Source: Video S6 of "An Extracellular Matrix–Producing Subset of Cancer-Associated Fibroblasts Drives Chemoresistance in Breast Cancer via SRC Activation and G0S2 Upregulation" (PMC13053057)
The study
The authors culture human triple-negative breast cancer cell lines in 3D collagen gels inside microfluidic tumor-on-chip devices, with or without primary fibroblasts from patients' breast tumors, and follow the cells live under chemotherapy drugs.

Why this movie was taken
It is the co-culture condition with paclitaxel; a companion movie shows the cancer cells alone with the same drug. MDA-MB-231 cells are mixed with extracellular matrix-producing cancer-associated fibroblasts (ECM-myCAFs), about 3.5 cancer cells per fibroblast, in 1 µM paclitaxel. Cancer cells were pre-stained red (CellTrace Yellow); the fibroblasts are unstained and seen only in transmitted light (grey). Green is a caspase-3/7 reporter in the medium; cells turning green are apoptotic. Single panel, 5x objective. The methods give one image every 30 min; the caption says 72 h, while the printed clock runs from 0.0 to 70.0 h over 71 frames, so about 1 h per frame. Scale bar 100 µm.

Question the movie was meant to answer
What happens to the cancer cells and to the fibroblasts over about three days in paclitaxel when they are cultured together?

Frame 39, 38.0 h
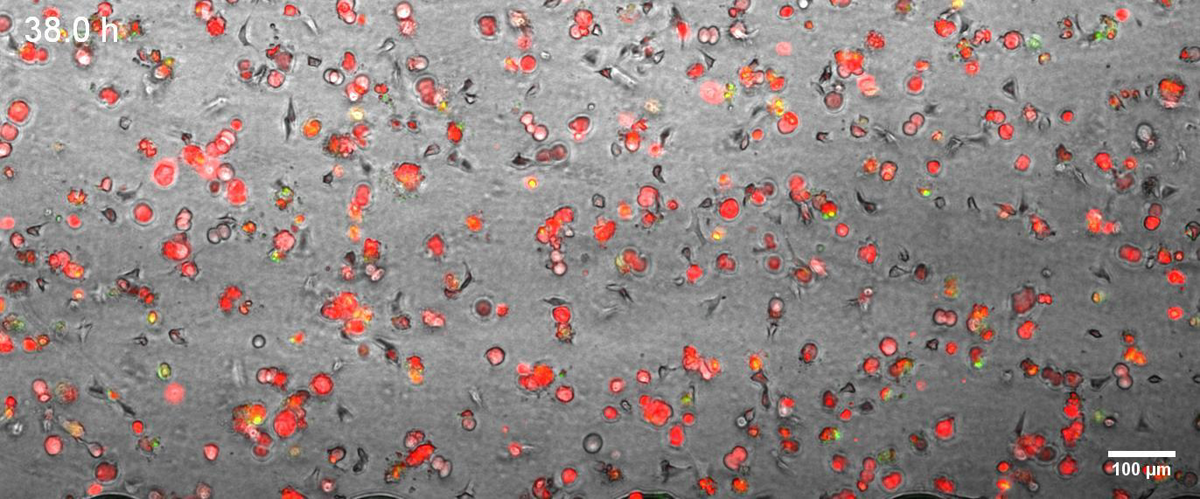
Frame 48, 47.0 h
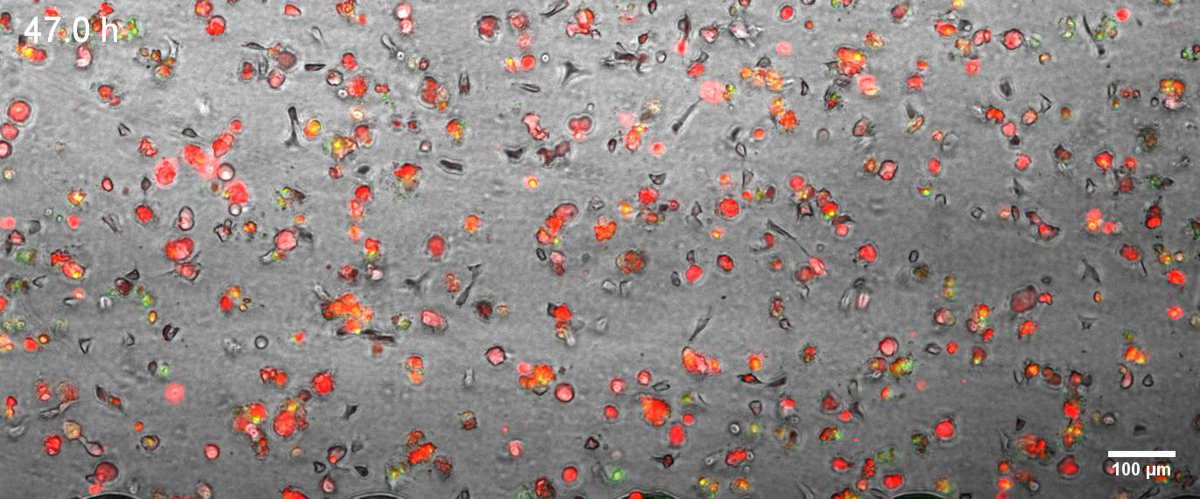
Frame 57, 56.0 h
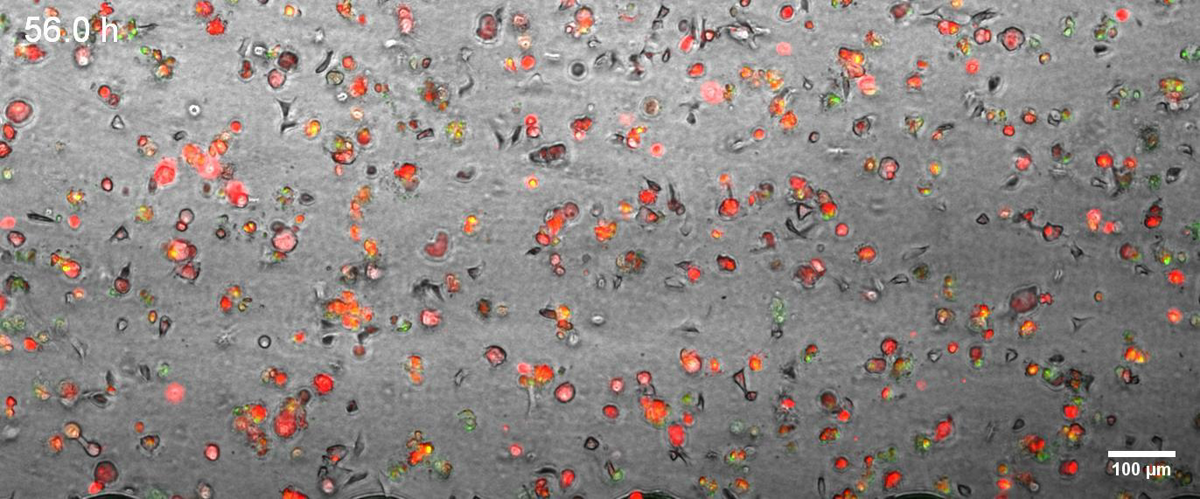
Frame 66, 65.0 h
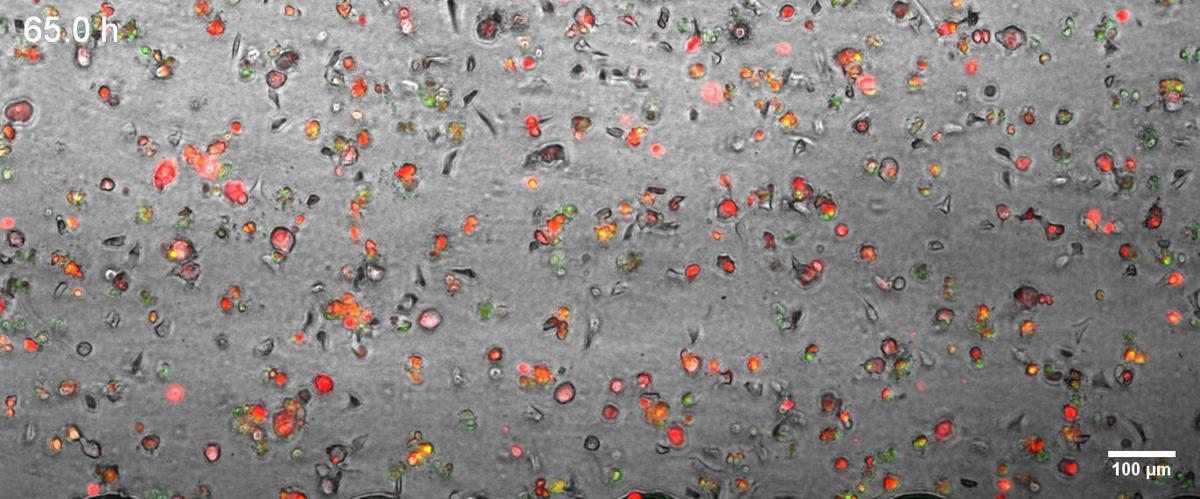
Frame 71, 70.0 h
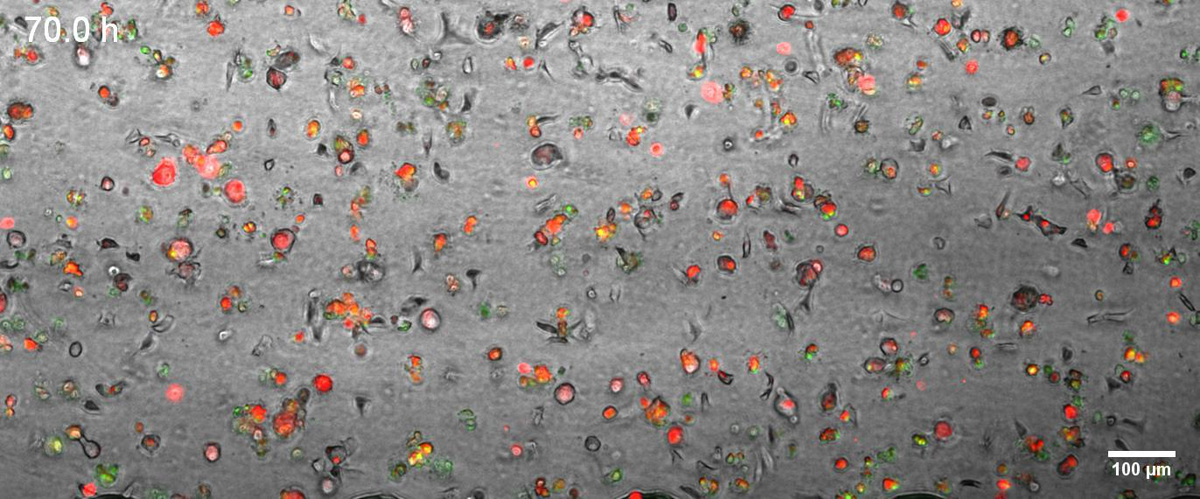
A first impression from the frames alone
A fibroblast-like cell rounds for about 14 h, then abruptly disintegrates without caspase reporter. Seen: an unlabelled, irregular refractile cell (42-48 h) becomes a smooth, bright-rimmed sphere by 50 h. It holds that form through 64 h, and by 65 h it is a small star-shaped remnant that stays to 70 h. No reporter or CellTrace is evident at any stage. Known: paclitaxel holds dividing cells rounded in mitosis for many hours. Inference: this may be a cycling fibroblast that arrested in mitosis and then lysed or died with little caspase-3/7 activity. If so, fibroblast deaths are invisible to both fluorescent readouts, and the apparent fibroblast resistance is overestimated. Detachment followed by a focus change is the main alternative.

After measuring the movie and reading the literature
One fibroblast rounds, then collapses without caspase signal
In paclitaxel, one crawling unlabelled cell stays a smooth ball for about 14 hours and then collapses within an hour, but the movie ends 5 hours later, too soon to say that its death escaped the cell-death reporter.

The event is real, in one cell. A cell without cancer-cell dye enters as a bright, out-of-plane spindle, crawls leftwards for many hours and is still elongated at 49 h. From 50 to 64 h it is a smooth bright sphere in 15 of 15 frames. At 65 h all bright signal is gone and a small dark star remains at the same place to the end. Neighbours and registration are steady across that step. The remnant differs from the empty gel seen there earlier and from a permanent speck nearby. Displayed red and green are exactly zero throughout.

What is untested comes first: there is no chromatin marker, membrane dye, raw green channel or later frame. Mitosis, lysis and true caspase silence are inferences.

The likely biology is ordinary. Paclitaxel holds dividing cells rounded (established knowledge). In the fibroblast-only paclitaxel movie, two cells take the same course: a smooth sphere for 11-13 frames, one-frame collapse, irregular remnant, then green within two or three frames. No such course was found in untreated fibroblasts, but the detector there is weak, and it did find a small ball that stayed round and green-free without drug. A quiet sphere is thus not proof of mitotic arrest.

The claim that this death was reporter-silent fails on follow-up time. In the same movie 19 round objects, mostly cancer cells where viewed, collapsed with time left to watch. Green rose above threshold in 17, but within 5 h in only 5; the median was 8 h. Our cell was watched for 5 h, lies out of focus, and the display clips more than half of all pixels to pure grey. One dim red cell stayed nearly green-free for 30 h after blebbing, so weak reporter is not peculiar to fibroblasts. Against this reading, both fibroblast controls lit faster than our cell had time to, so low-caspase death is not excluded.

Departure from the focal plane is unlikely, because a stationary remnant marks the spot and no cell is seen leaving, although this cell had re-elongated once before. Death at the moment of rounding, followed by late rupture, remains possible.

The paper reports that paclitaxel changes fibroblast movement and shape with a mild effect on apoptosis and survival, and plots both. The passages read do not mention this event. Its survival formula subtracts apoptotic cells, so a truly silent death could be missed, but one cell cannot show that resistance is overestimated. Death of primary fibroblasts after taxane arrest is known, with caspase-dependent death reported as the rule. This is a single example of a known kind.

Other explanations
(1) Caspase-independent lysis (about 12%): for, no green in 6 remnant frames and faster green in 2 of 2 S16 fibroblasts; against, 14 of 19 collapses in this movie were also not green within 5 h, and display clipping. (2) The cell re-spread or left the plane, leaving debris (about 12%): for, this cell re-elongated after frame 41, another S6 cell at (15,432) rounds and re-elongates, and many S16 spheres fade or move in depth; against, no elongated bright cell lies nearby in frames 66-68, the change takes one frame, and the remnant is stationary at the same place. (3) The cell was already dead when it rounded at 50 h and 65 h is late rupture (about 10-15%): for, untreated S13 also contains a small bright ball that stays round and green-free for 20 frames, (515,640), so a quiet ball is not proof of mitotic arrest; against, both S16 spheres were green-negative before collapse and lit only after it. (4) Dye-poor cancer cell (about 5%): against, the long spindle crawl. (5) Stage shift or frame fault (<2%): excluded by registration and unchanged neighbours.

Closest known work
Nearest: PMC9520339 (opened, passages): primary human fibroblasts and cancer lines in Taxol, single-cell fates. Fibroblasts slipped in 60-80% of cases, with relatively frequent death after slippage. Using CellEvent and TMRE they conclude that death goes via MOMP and caspase-3/7 (shown in lines such as HeLa and A549), and they cite an earlier claim of caspase-independent death (Niikura 2007). Same: drug, fibroblast class, reporter, arrest then death. Differs: 2D, not tumour fibroblasts, no cancer co-culture. Left as new: only one example in a 3D tumour-fibroblast co-culture, without proof of mitosis or of caspase silence. PMC8034728 (opened, passages): same chip, dye and reporter; scores red-to-green cancer cell transitions; no reporter-silent fibroblast deaths in the passages read. PMC4868679 and PMC7429963 (not opened, search openings only): paclitaxel arrest then death or slippage.

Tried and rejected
Unguided window tracking locked onto a neighbouring dark cell in frames 40-61 and was discarded for guided tracking. Brightness-loss ranking in S16 mostly returned cells moving or fading in depth; 2 of the 11 shown were true collapses. The correlation detector ranked the target first in S6 but missed both S16 collapses in its top 9, because their remnants change; its null results in S12, S13 and S3 are therefore weak. A nearly colourless S6 cell at (592,446) looked like a repeat (smooth sphere over about frames 28-40, blebbing at 41, mean G-B at most 1.3 to frame 71, single-pixel maximum 16), but it carries red (R-B about 10 after collapse), so it is probably a dim cancer cell. Green lags are threshold-based, only 11 of 19 events were inspected by eye, and long lags may include neighbouring cells. In S5 the 3 events lagged 3, 11 and 21 frames.

